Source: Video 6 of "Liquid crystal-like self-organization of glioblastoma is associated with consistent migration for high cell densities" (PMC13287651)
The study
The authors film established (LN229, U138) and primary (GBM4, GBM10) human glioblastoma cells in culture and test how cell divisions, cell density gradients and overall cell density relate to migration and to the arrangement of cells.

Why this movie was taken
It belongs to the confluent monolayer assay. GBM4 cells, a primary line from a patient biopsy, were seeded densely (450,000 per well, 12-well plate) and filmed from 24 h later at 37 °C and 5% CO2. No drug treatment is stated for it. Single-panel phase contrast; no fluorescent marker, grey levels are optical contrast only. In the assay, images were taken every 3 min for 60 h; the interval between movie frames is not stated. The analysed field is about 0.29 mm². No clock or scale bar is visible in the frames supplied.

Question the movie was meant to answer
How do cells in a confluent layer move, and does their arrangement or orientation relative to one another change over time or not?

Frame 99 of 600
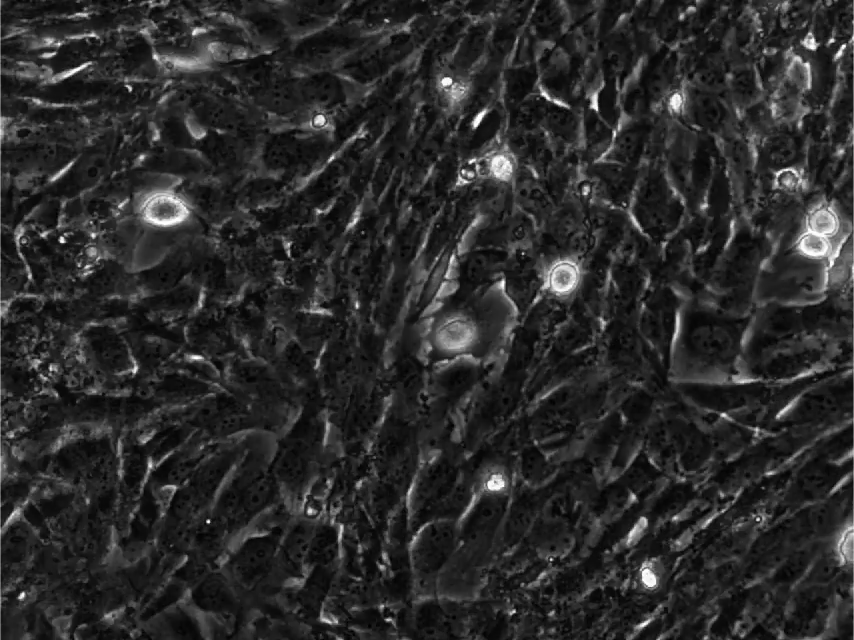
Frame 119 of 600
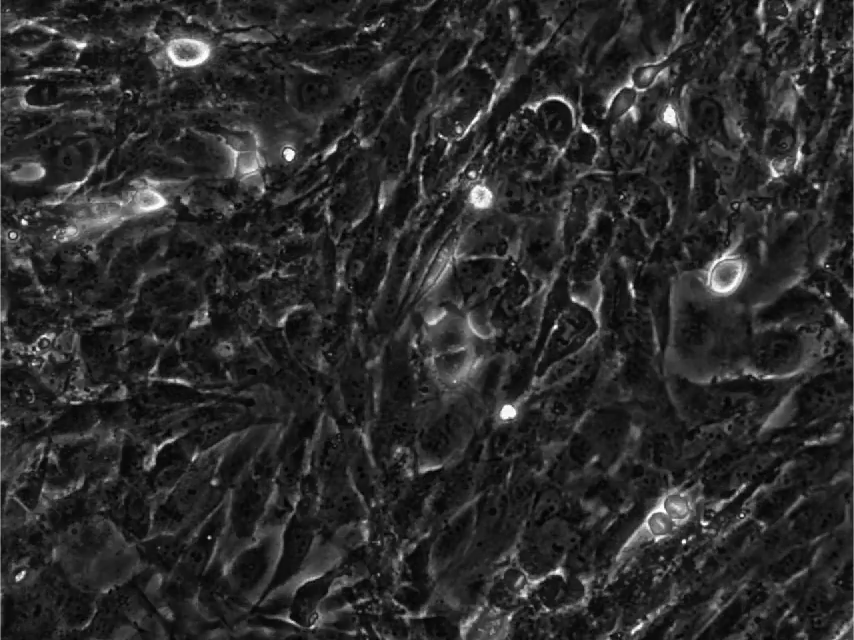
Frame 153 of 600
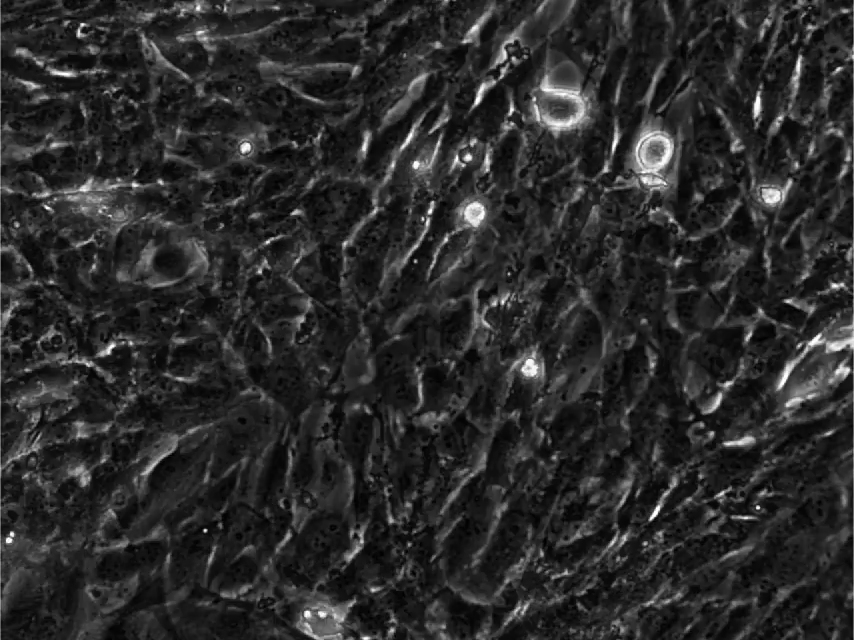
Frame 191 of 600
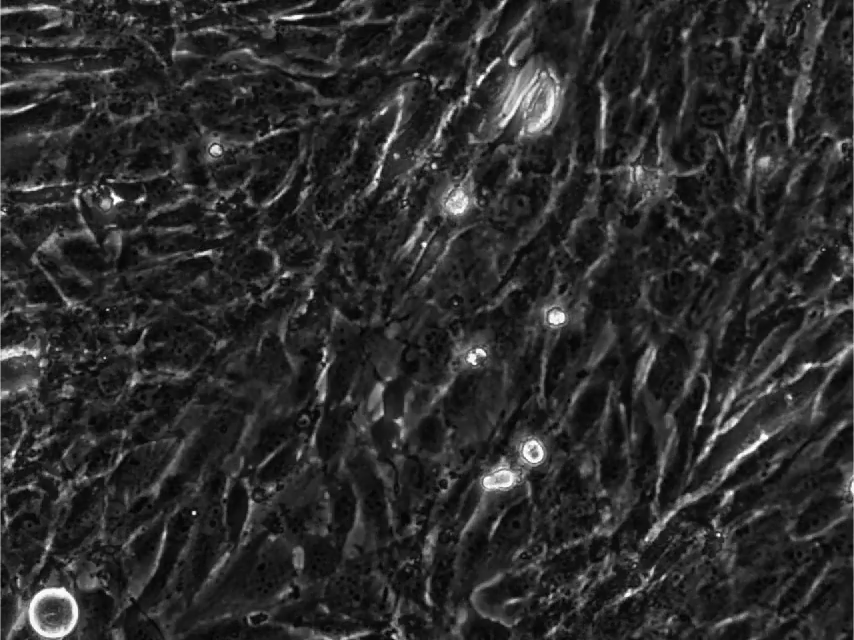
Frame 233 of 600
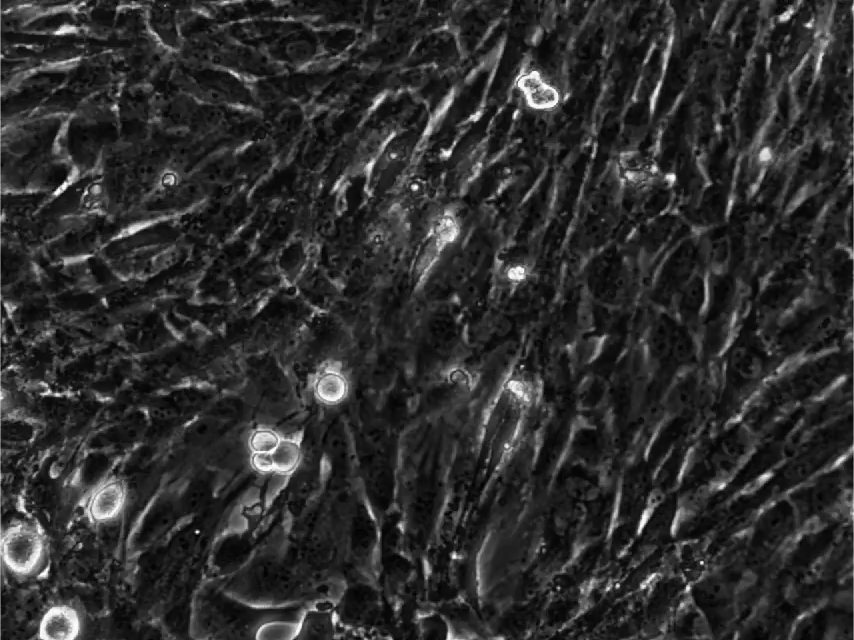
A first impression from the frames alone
One long-lived corpse rides up the local axis, then reverses near frame 342, so the streams change direction in place. Joining the contact-sheet positions, what looks like one compact body climbs from the lower right-centre (about 99) to the upper centre (about 342), pausing at 291-342. It then descends along nearly the same track until about 427. The reversal falls where the summary places the onset of stable opposing streams (about 336). The clump right of centre makes a similar climb later and turns back after about 553. These are two up-then-down reversals, the second farther right and later. A guess is that the boundary between downward and upward bands moves sideways, or that carriers swap bands. Either way, the two-way pattern is not a fixed set of lanes. Body identity across sampled frames is inferred.

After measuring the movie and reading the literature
A carried cell remnant reverses with its neighbours
In one film of packed brain-tumour cells, a bright cell remnant rode up and then came back down together with the cells around it, apparently because the border between up-moving and down-moving groups shifted, though that border is hard to locate and was caught in one event only.

What cannot be claimed comes first. This is one body, one event and one GBM4 field. Reversals are not special to streaming layers: tracked bodies reversed in 1 of 3 cases here, 1 of 2 in U138, 1 of 4 in GBM10 and 2 of 9 in LN229, and strong local flow flips affect 53% of sites here against 71-78% in the other three movies. Other GBM4 fields could not be tested, and no experiment perturbs the streams.

What is seen is solid. A confluent layer becomes aligned along one tilted axis, with cells moving both ways. One compact bright body was followed without a break from frame 99 to 428, and its risky passages were viewed directly. It climbs about 300 px, pauses at 295-342 and descends about 89 px. Two details of the first report were wrong: the return lies about 70 px further left, and the second clump turns more than once. The movie has no splices and little drift.

The neighbours turn as well. Flow around the body is mostly upward before 340 and downward after. It correlates with the body's motion at r=0.73 nearby and falls below the null beyond about 80 px. Of two neighbouring bodies tried, one gave a clean track and it turned too; the other track failed.

The cause is less certain. Flow maps show a downward domain on the left and an upward one on the right. At 271-300 their border lies left of the body in 5 of 5 strips. It then jumps right with non-overlapping bounds in only 2 of 5, those at the body's height and just above; in three it is unclear. Fixed boxes at the turning point change sign, but one lower on the up-leg never does. So a local border shift is the leading explanation, at about 55%; the body's own drift into down-moving cells is the main rival, at about 30%.

Frame 342 is not the birth of stable streams: the left-down/right-up pattern is already present before 261 and the border is back near its earlier place by 421.

The source paper reports antiparallel streams and low polar order; Figs 1, 5, 6 and 7 and the supplement text show no remnants or border positions. Endothelial streams already contain cells that reverse without turning. What is left as new is a single local event. That the body is dead and passively carried is inferred.

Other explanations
A. Body drifts into fixed down-moving cells (about 30%). For: it drifts left throughout, about 40 px across the axis; the lower up-leg box stays upward and the unclear strips allow a fixed border there. Against: boxes at the turning point reverse in place.

B. Ordinary local velocity fluctuation of a motile layer, with no meaningful border (about 10% as the whole story; overlaps with the lead). For: flips and body reversals occur in 3 of 3 other movies, including non-streaming layers; wide border bounds. Against: the left-down/right-up pattern survives averaging over frames 301-600 here.

C. Body hauled alone, for example by one engulfing cell, while neighbours rise (about 4%). For: it moves faster than the ring mean. Against: ring flow and one cleanly tracked neighbour body reverse too.

D. Different bodies before and after 342, or stage drift (about 1%). Against: continuous track and viewed frames; drift negligible.

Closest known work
PMC9120158 (opened), nearest: antiparallel endothelial streams on grooves. Same: opposing streams in an aligned layer; cells 'spontaneously reverse their direction of motion without turning the cell body' faster than streams develop. Different: grooves set the axis, and corridor positions are relatively constant. What is left as new: one GBM4 event in which a carried body and its neighbours reverse, apparently as the border moves.

PMC11095212 (opened): glioma oncostreams in vitro. Same: aligned glioma cells with opposite-moving neighbours. Different: the passages found concern formation and drug disruption, not border motion.

PMC7244185 (abstract only): model of glioma flocks and streams.

PMC11754464 (abstract only): stochastic local polar order in nematic Myxococcus colonies.

PMC13287651 (source paper, opened): antiparallel streams, no local reversal in the parts read.

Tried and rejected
Automatic blob linking fragmented the body, so it was replaced by a dynamic-programming track plus viewing. Rings closer than 28 px were dropped as contaminated by the body. Flow controls: synthetic shift recovered; core flow follows the body at r=0.98 but under-reads displacement, so flow sizes are lower bounds. A first batch survey returned no output; a smaller one ran. Discarded for jumping to another body: left neighbour track, and clump track after about 501. Rejected: that 342 starts stable streaming, since left-down/right-up is already present at 181-260; that reversals are special to streaming layers. Weakened: a border jump across the whole field, clear in only 2 of 5 strips.

